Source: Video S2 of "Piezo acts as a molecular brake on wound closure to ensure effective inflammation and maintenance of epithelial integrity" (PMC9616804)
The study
The authors use a laser to wound the ventral epidermis of living stage 15 Drosophila embryos, film the repair by confocal microscopy, and test what Piezo, a mechanosensitive channel involved in calcium influx, does in re-epithelialization and inflammation.

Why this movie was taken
It compares embryos in which Piezo is knocked down by RNAi only in the epidermis (GAL4/UAS system) with controls. Left panel: Control; right panel: Piezo RNAi. Green is a GFP protein trap in neuroglian (Nrg), a septate junction component, which marks the epidermis and outlines its cells. The magenta asterisk marks the wound site. Embryos are mounted ventral side up. Z-stacks 11 µm deep were taken every 30 s with a 40x objective. The printed clock (h:min:s) counts from wounding and runs from 30 s before it to 1 h 29 min after. Scale bars 20 µm. The exact control genotype is not given in the caption.

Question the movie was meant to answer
Does reducing Piezo in the epidermis alone change how a wound there is repaired, compared with the control?

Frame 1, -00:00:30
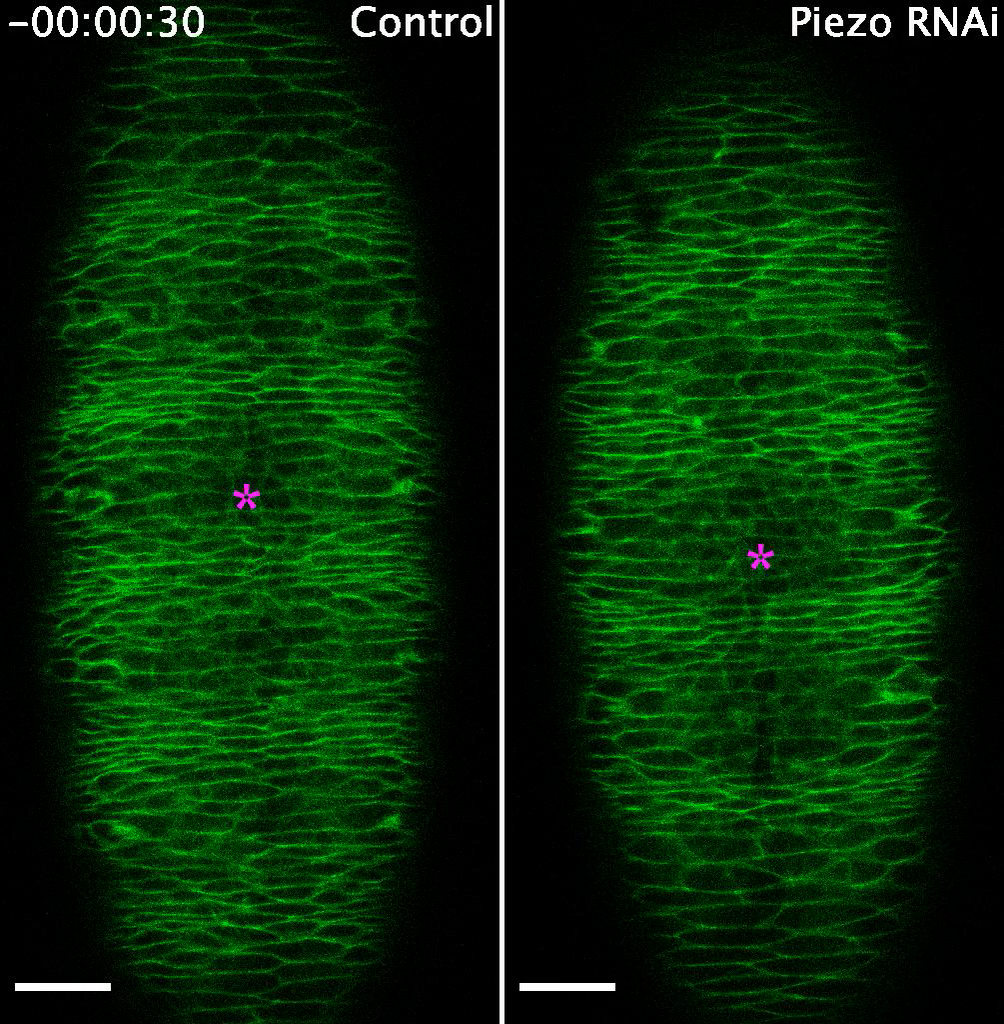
The ventral epidermis is a single-layered epithelium, still sealed and continuous in both embryos 30 s before wounding. Neuroglian-GFP sits in the septate junctions, which close off the space between neighbouring cells, so its unbroken outlines show an intact barrier. Cells are stretched across the embryo, perpendicular to the head-tail axis, and bands of thin, tightly packed cells alternate with bands of broader ones, reflecting segmental patterning. Paired clusters of small, strongly outlined cells repeat along both flanks, probably sensory organs. The knockdown tissue has the same organisation, so losing epidermal Piezo has not grossly disrupted it, although RNAi may leave some channel behind.

In other work on fly embryos, wounding triggers a rapid calcium rise in surrounding cells. The wound-edge cells then assemble an actomyosin cable that contracts like a purse string, while protrusions help draw and knit the edges together. Piezo opens under membrane tension and can admit calcium, so it could link the mechanical shock of wounding to this repair machinery. The laser is about to strike near the ventral midline in each embryo. Because Nrg reports cell outlines, the movie can reveal gap size, cell shape and closure, but not calcium, actin or immune cells directly.

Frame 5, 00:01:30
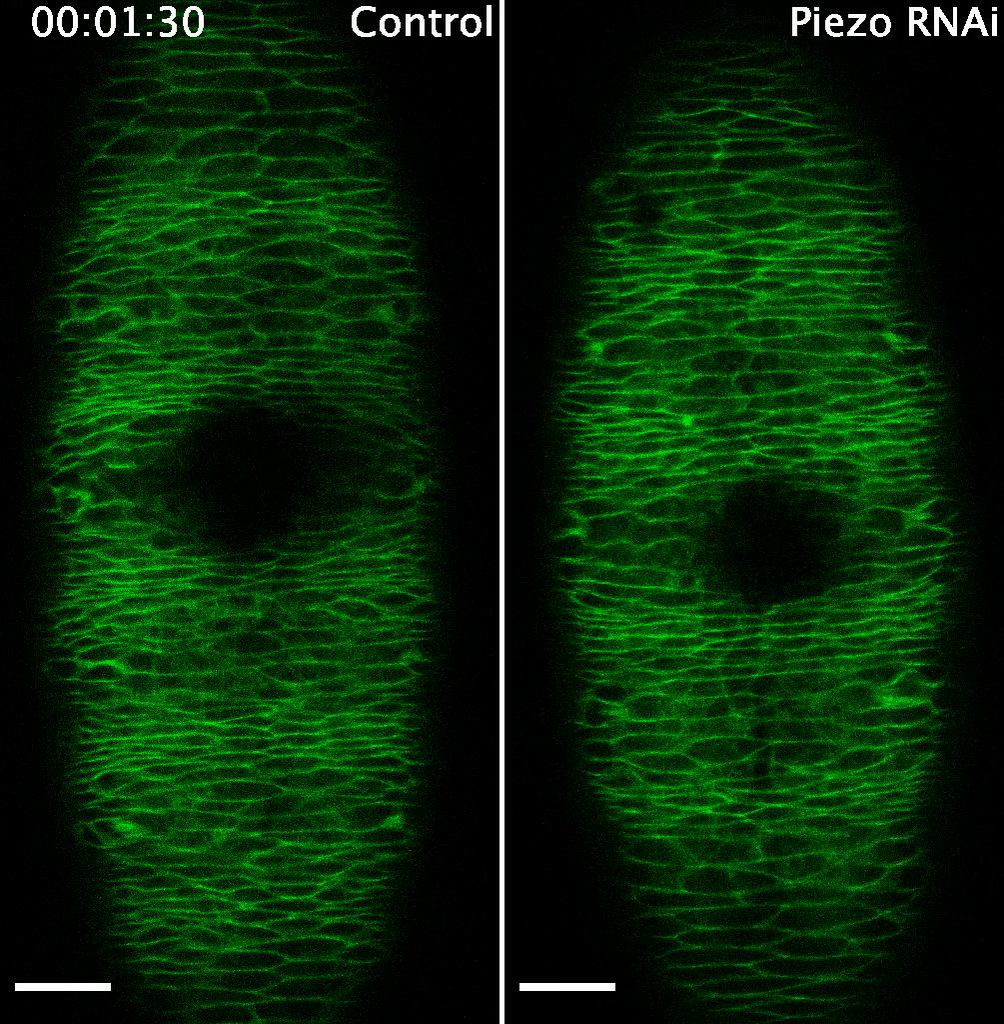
The laser has breached the epidermis in both embryos, and each wound is still in its opening phase. Neuroglian outlines fade at the target first, then disappear over about a minute as the struck cells and their junctions are lost. The cleared core is roughly 30 µm across in the control and 25-28 µm in the knockdown, about half as large again in area in the control. Rows of cells just anterior and posterior to the control wound bow around it, and the probable sensory clusters flanking the wound spring about 6 µm further apart in the control and 4 µm in the knockdown, while clusters in other segments stay put. The surviving sheet has therefore been displaced, not merely bleached. This fits elastic recoil: cutting a tissue under tension lets its neighbours pull back. Dimmer outlines flanking the control wound could mark damaged, bleached or out-of-focus cells.

The knockdown wound becomes visible about 30 s later, more likely a timing offset than a Piezo effect, which may explain part of its smaller size. It also opens readily, as expected if this early gaping is largely passive. The membrane stretch is a plausible trigger for Piezo, but no closure has begun, so repair cannot yet be compared; starting wound size will matter when it is.

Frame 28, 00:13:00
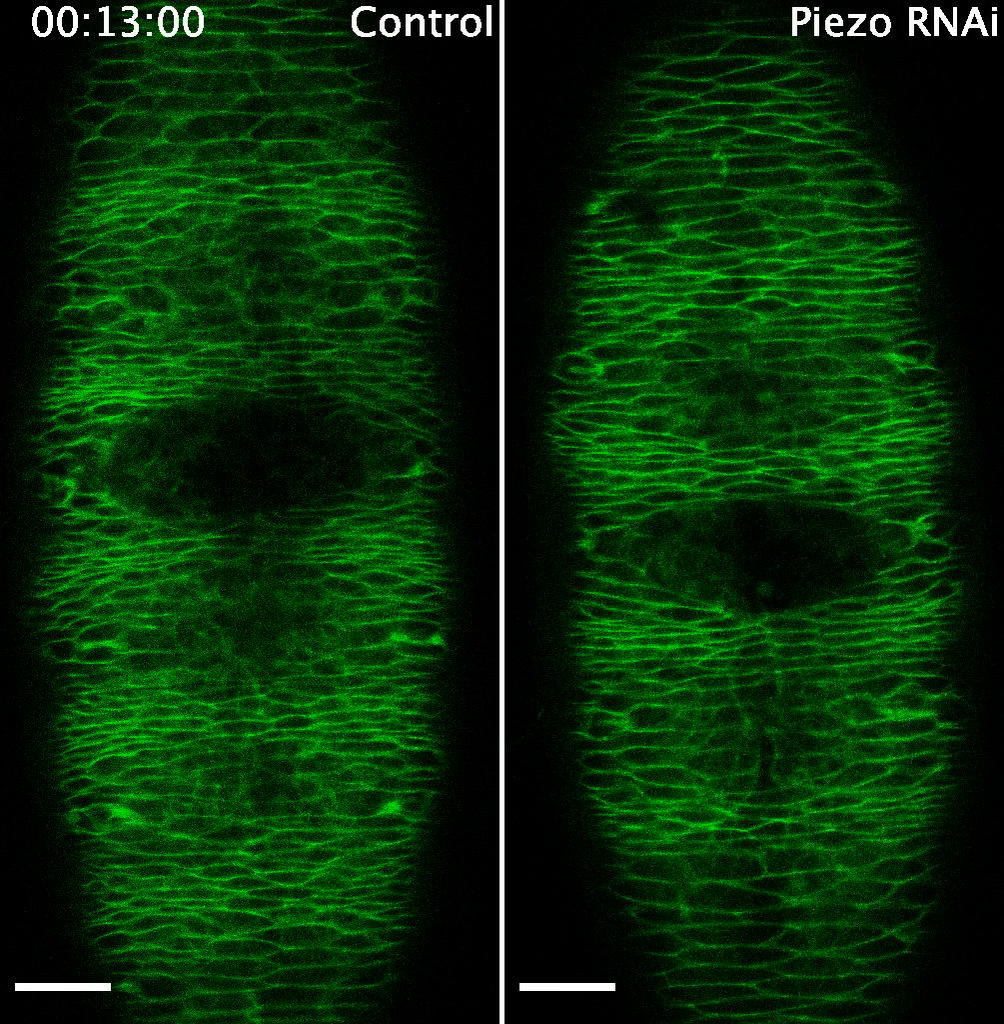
Both wounds have already passed their widest and begun to close. Each spreads along the cells' long axis into a lens about 58 µm long and is largest at about 3-4 min. By 13 min the margins have come together head to tail, from about 32 to 27 µm in the control and 27 to 24 µm in the knockdown, a loss of roughly a tenth of the area.

The earlier 25-30 µm figure captured only the core of the damage. The cells flanking it lose their Neuroglian outlines too, within about 3 min in the control; in the knockdown they are still outlined then, round up into ring-like profiles and fade to a faint mesh by about 10 min. These cells are probably dying or being extruded; in other work on laser-wounded fly embryos, dying cells ring the wound and are extruded (PMC11392819). The sensory clusters beyond them now lie about 9 µm (control) and 3 µm (knockdown) further apart than before wounding, so tension has also pulled the sheet sideways. Intact cell rows curve along the smooth margins, consistent with a taut actomyosin cable, though Neuroglian cannot show one. Patchy outline loss along the midline away from both wounds is probably a focal shift.

The gaps have similar lengths, but the control's is about a quarter larger in area. Piezo knockdown shows no clear effect on this phase.

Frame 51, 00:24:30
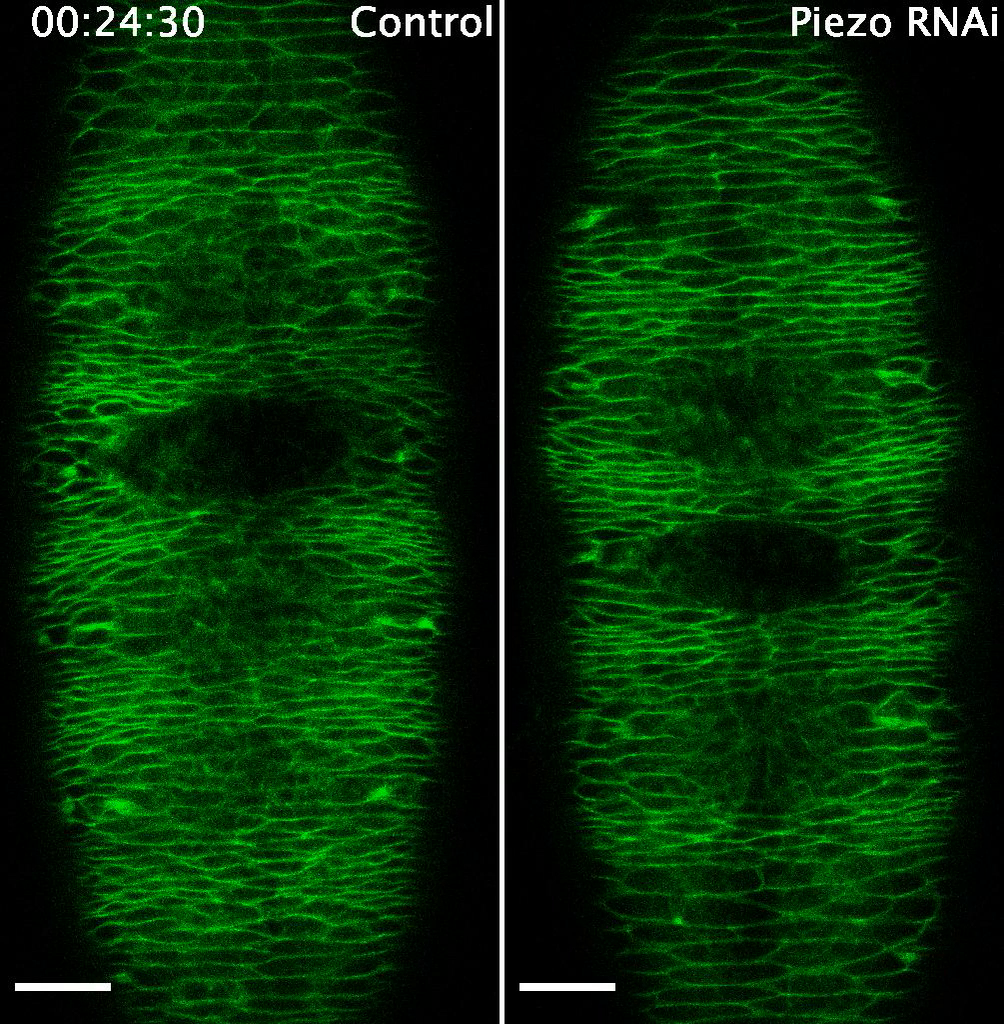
Both epidermises are closing steadily and at about the same relative pace, as surviving cells draw their margins inward. The control gap shrinks from about 58 × 27 to 50 × 21 µm and the smaller knockdown gap from about 58 × 24 to 40 × 19 µm, so each has lost a little over a third of its area. The knockdown shortens more along its long axis, where outlined cells now occupy both pointed ends. This could be edges meeting at the corners and zipping together, or flank cells regaining visible Neuroglian outlines. The remaining edges stay smooth and curved, as a contracting actomyosin cable would leave them.

In the knockdown the flanking sensory clusters come about 5 µm closer together while pairs in other segments move by 1 µm or less, so the closing wound is already pulling on cells well lateral to its edge. The control's pair narrows by about 3 µm, little more than pairs elsewhere.

The faint mesh in one half of the control gap brightens rather than clearing. It could be cell remnants, advancing cells or recruited macrophages; in a companion movie of this paper, labelled cells that look like macrophages fill the lateral parts of a control wound by about 19 min. Reduced epidermal Piezo has neither prevented closure nor clearly sped it up so far.

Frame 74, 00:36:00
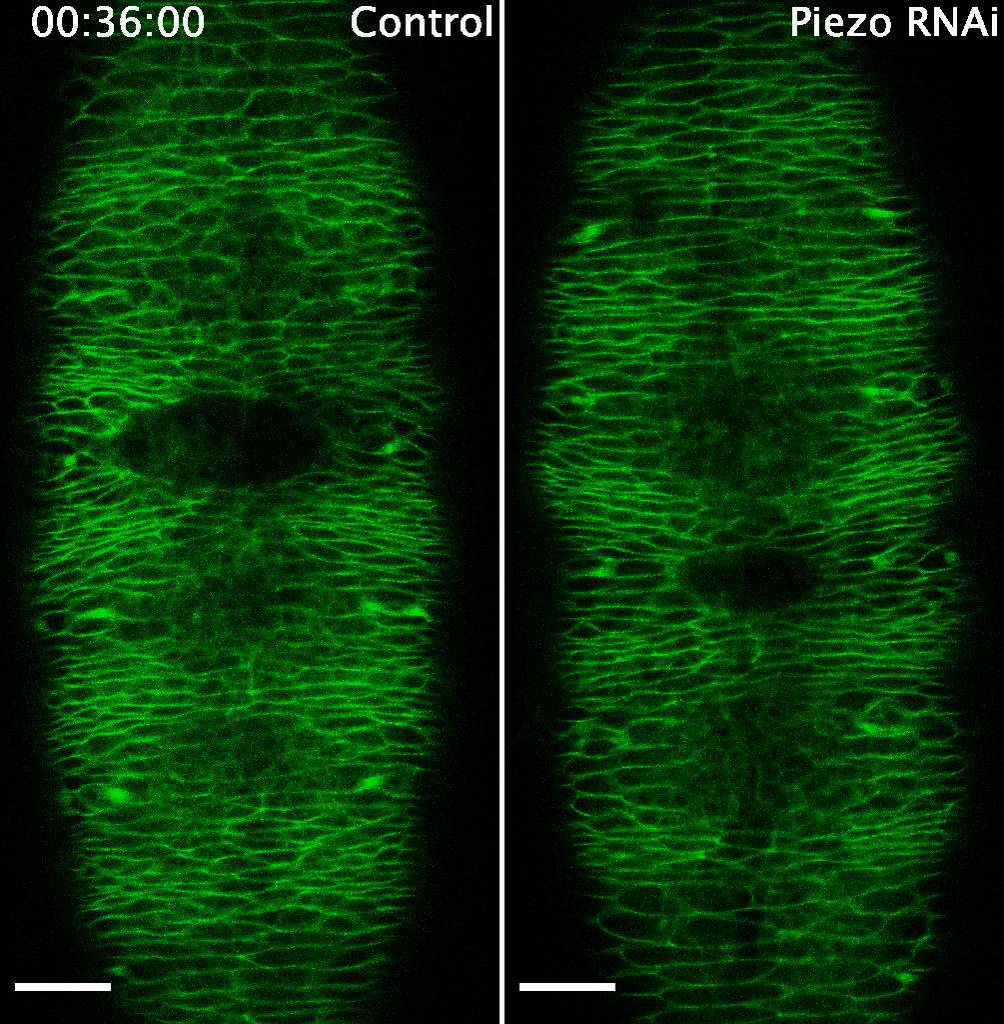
The knockdown epidermis is now clearly closing faster than the control. Its gap shrinks steadily from about 40 × 19 to 30 × 13 µm, roughly halving in area, while the control's goes only from about 50 × 21 to 45 × 18.5 µm, a loss of under a fifth. As both gaps had lost the same fraction of their area by 24:30, the control's larger wound does not easily explain this divergence.

In the knockdown, the wound's two ends come about 12 µm closer together and the probable sensory clusters flanking them about 6 µm, while pairs in other segments move by 2 µm or less. The repair is thus pulling in tissue well lateral to the wound. The ends gain about twice as much as the clusters, so the cells between must be stretching inward, or opposing edges are zipping together at the corners; gap outlines alone cannot separate these. The smooth oval margin still fits a contracting cable.

In the control, a thin Neuroglian-outlined strand reaches into the gap from one long margin at the ventral midline, first visible at about 29 min. It may be a midline cell or junction being drawn in.

Epidermal Piezo may normally restrain closure, perhaps through calcium entry that tunes edge contractility, adhesion or protrusion, but one embryo each cannot establish that.

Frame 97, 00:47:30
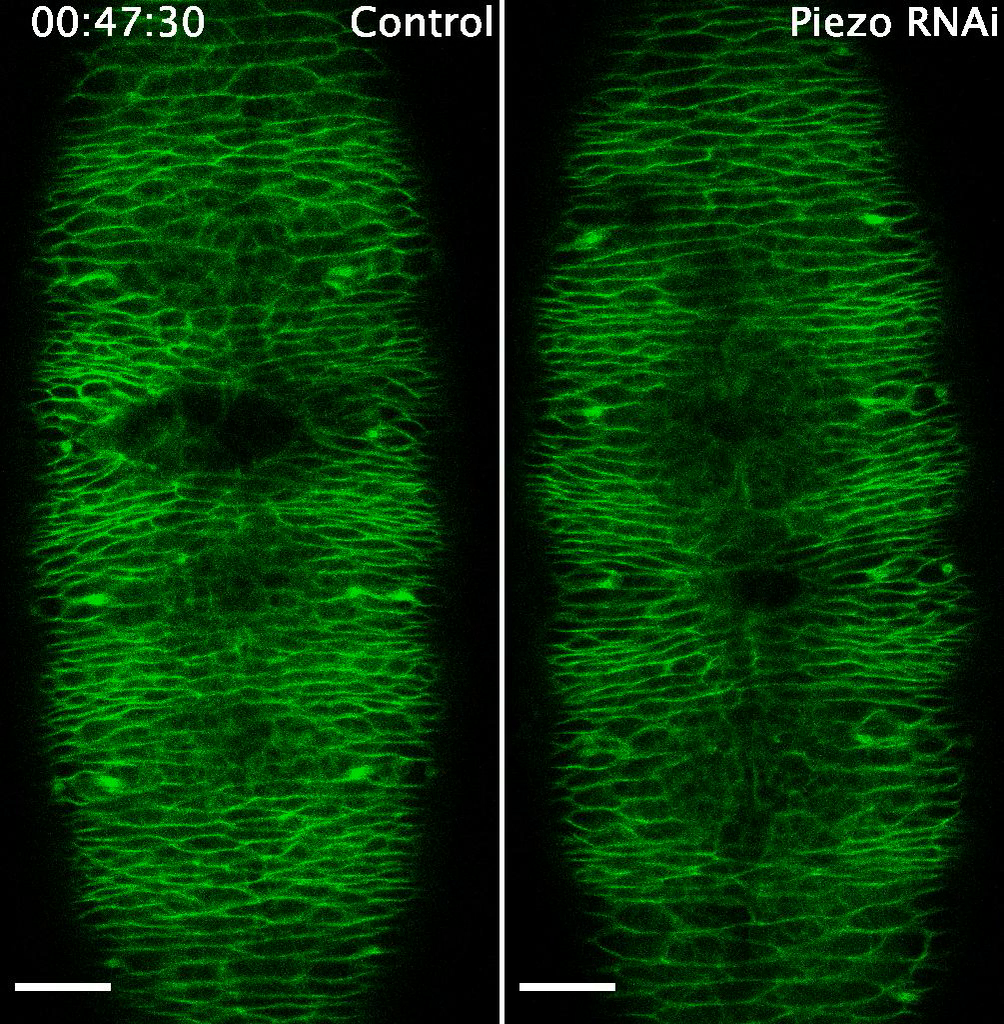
The knockdown epidermis is nearing closure while the control still has a wide gap. Its clearly open area shrinks from about 30 × 13 to 13 × 9 µm, a loss of roughly two thirds, mostly by about 43 min. The control narrows only from about 45 × 18.5 to 40 × 18 µm.

The knockdown closes unevenly: one lateral end advances some 12 µm, the other about 3-4 µm, while the flanking sensory clusters barely move inward. Surrounding cell rows now converge on the remaining hole, so these cells are probably stretching inward as edges meet at that corner and zip together. Zipping would depend on protrusions and new adhesion, with cable contraction pulling alongside, but Neuroglian shows neither.

Within the control gap, the mesh in one half keeps brightening, and outlines including the midline strand now set off a separate dark lobe beside the main opening. These could be advancing cells, persistent remnants or recruited macrophages, and only the first would be closure. The widening lead fits Piezo restraining closure, still from one embryo each.

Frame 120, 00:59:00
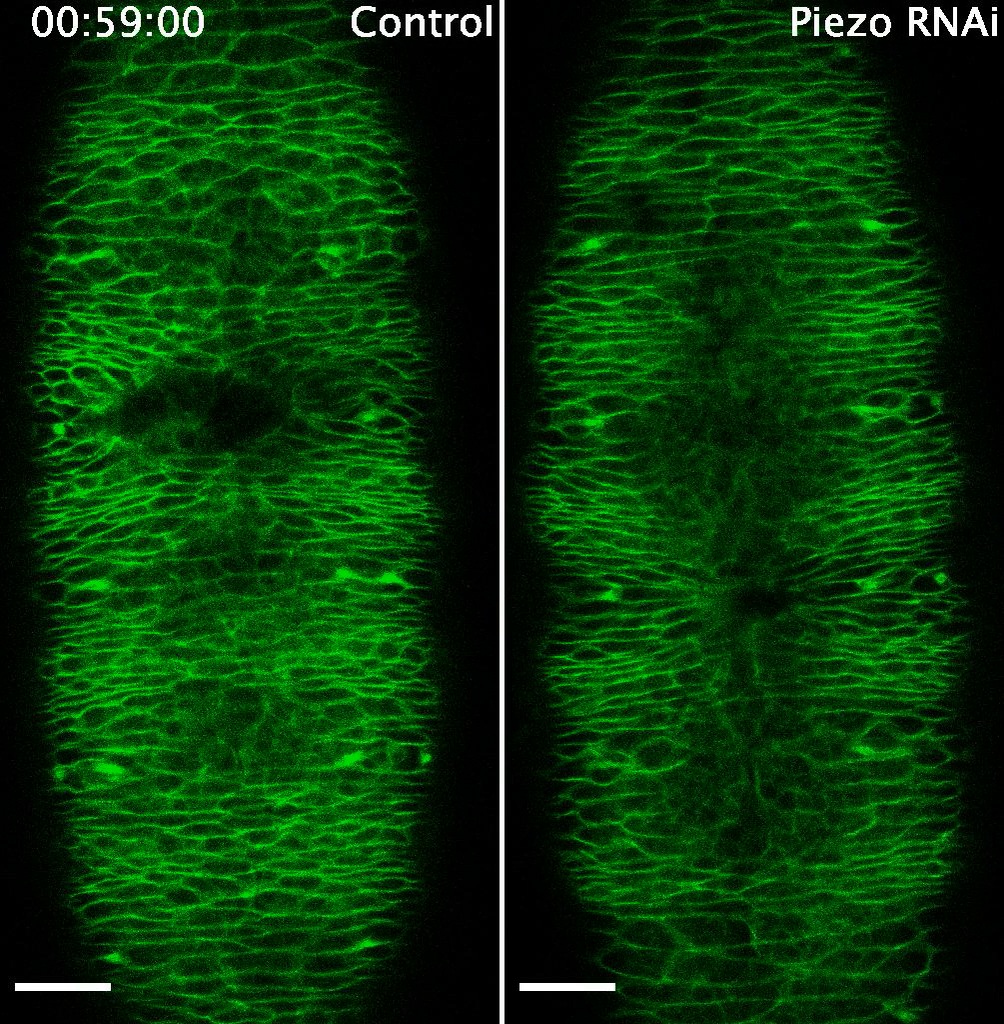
The knockdown epidermis is drawing its last opening shut, while the control's margins have almost stalled. The knockdown gap shrinks from about 13 × 9 to 10 × 6 µm, roughly halving in area, and flattens toward a slit, mostly after about 53 min. Surrounding rows fan in more tightly. The flanking sensory clusters come about 2 µm closer together, but pairs in other segments narrow by about 1 µm too, so little of this is a new pull from the wound. A contracting cable could close the slit, with opposing edges then adhering across it; neither is visible here.

The control gap's outline stays near 39 × 17 µm, and its sensory clusters do not converge. Its shift along the embryo matches that of clusters elsewhere, so it is drift. Inside that outline, however, Neuroglian-outlined profiles fill more of one half, and the darkest part of the opening shrinks by about a quarter. This may be tissue advancing from one margin, or remnants or macrophages collecting there. The growing contrast fits Piezo restraining closure, though this control may simply be slow.

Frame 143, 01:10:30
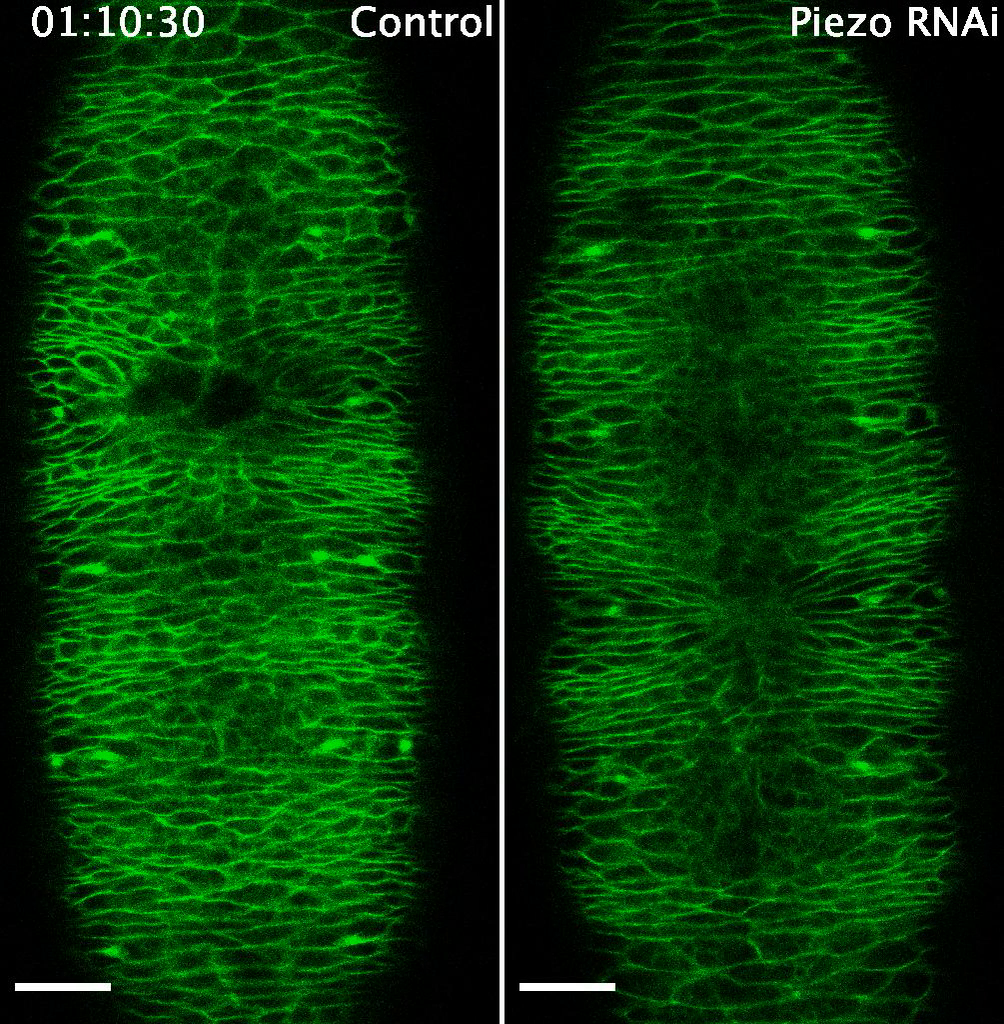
The knockdown epidermis has lost its last visible opening, while the control has resumed closing but remains open. The knockdown's slit is still dark at about 61 min, faint by 63 and gone by 64-65. Opposing edges have probably met and adhered. Neuroglian at the meeting point recovers to about the level of the ventral midline in unwounded segments, which is dim too, but it stays diffuse, so rebuilt septate junctions and a restored barrier are not shown. Surrounding rows still fan into that point and the flanking sensory clusters stay as close together, so the cells have not yet relaxed.

The control gap shrinks from about 39 × 17 to 29 × 14 µm. A Neuroglian-outlined strand along the ventral midline, continuous with rows on one side of the wound, crosses it from about 62 min and divides it into two dark lobes. This is most simply cells or joined edges bridging the gap. Sensory clusters converge in other segments too, so that narrowing is not wound-specific. The control's repair is thus slow, not arrested, and the contrast still fits Piezo restraining closure.

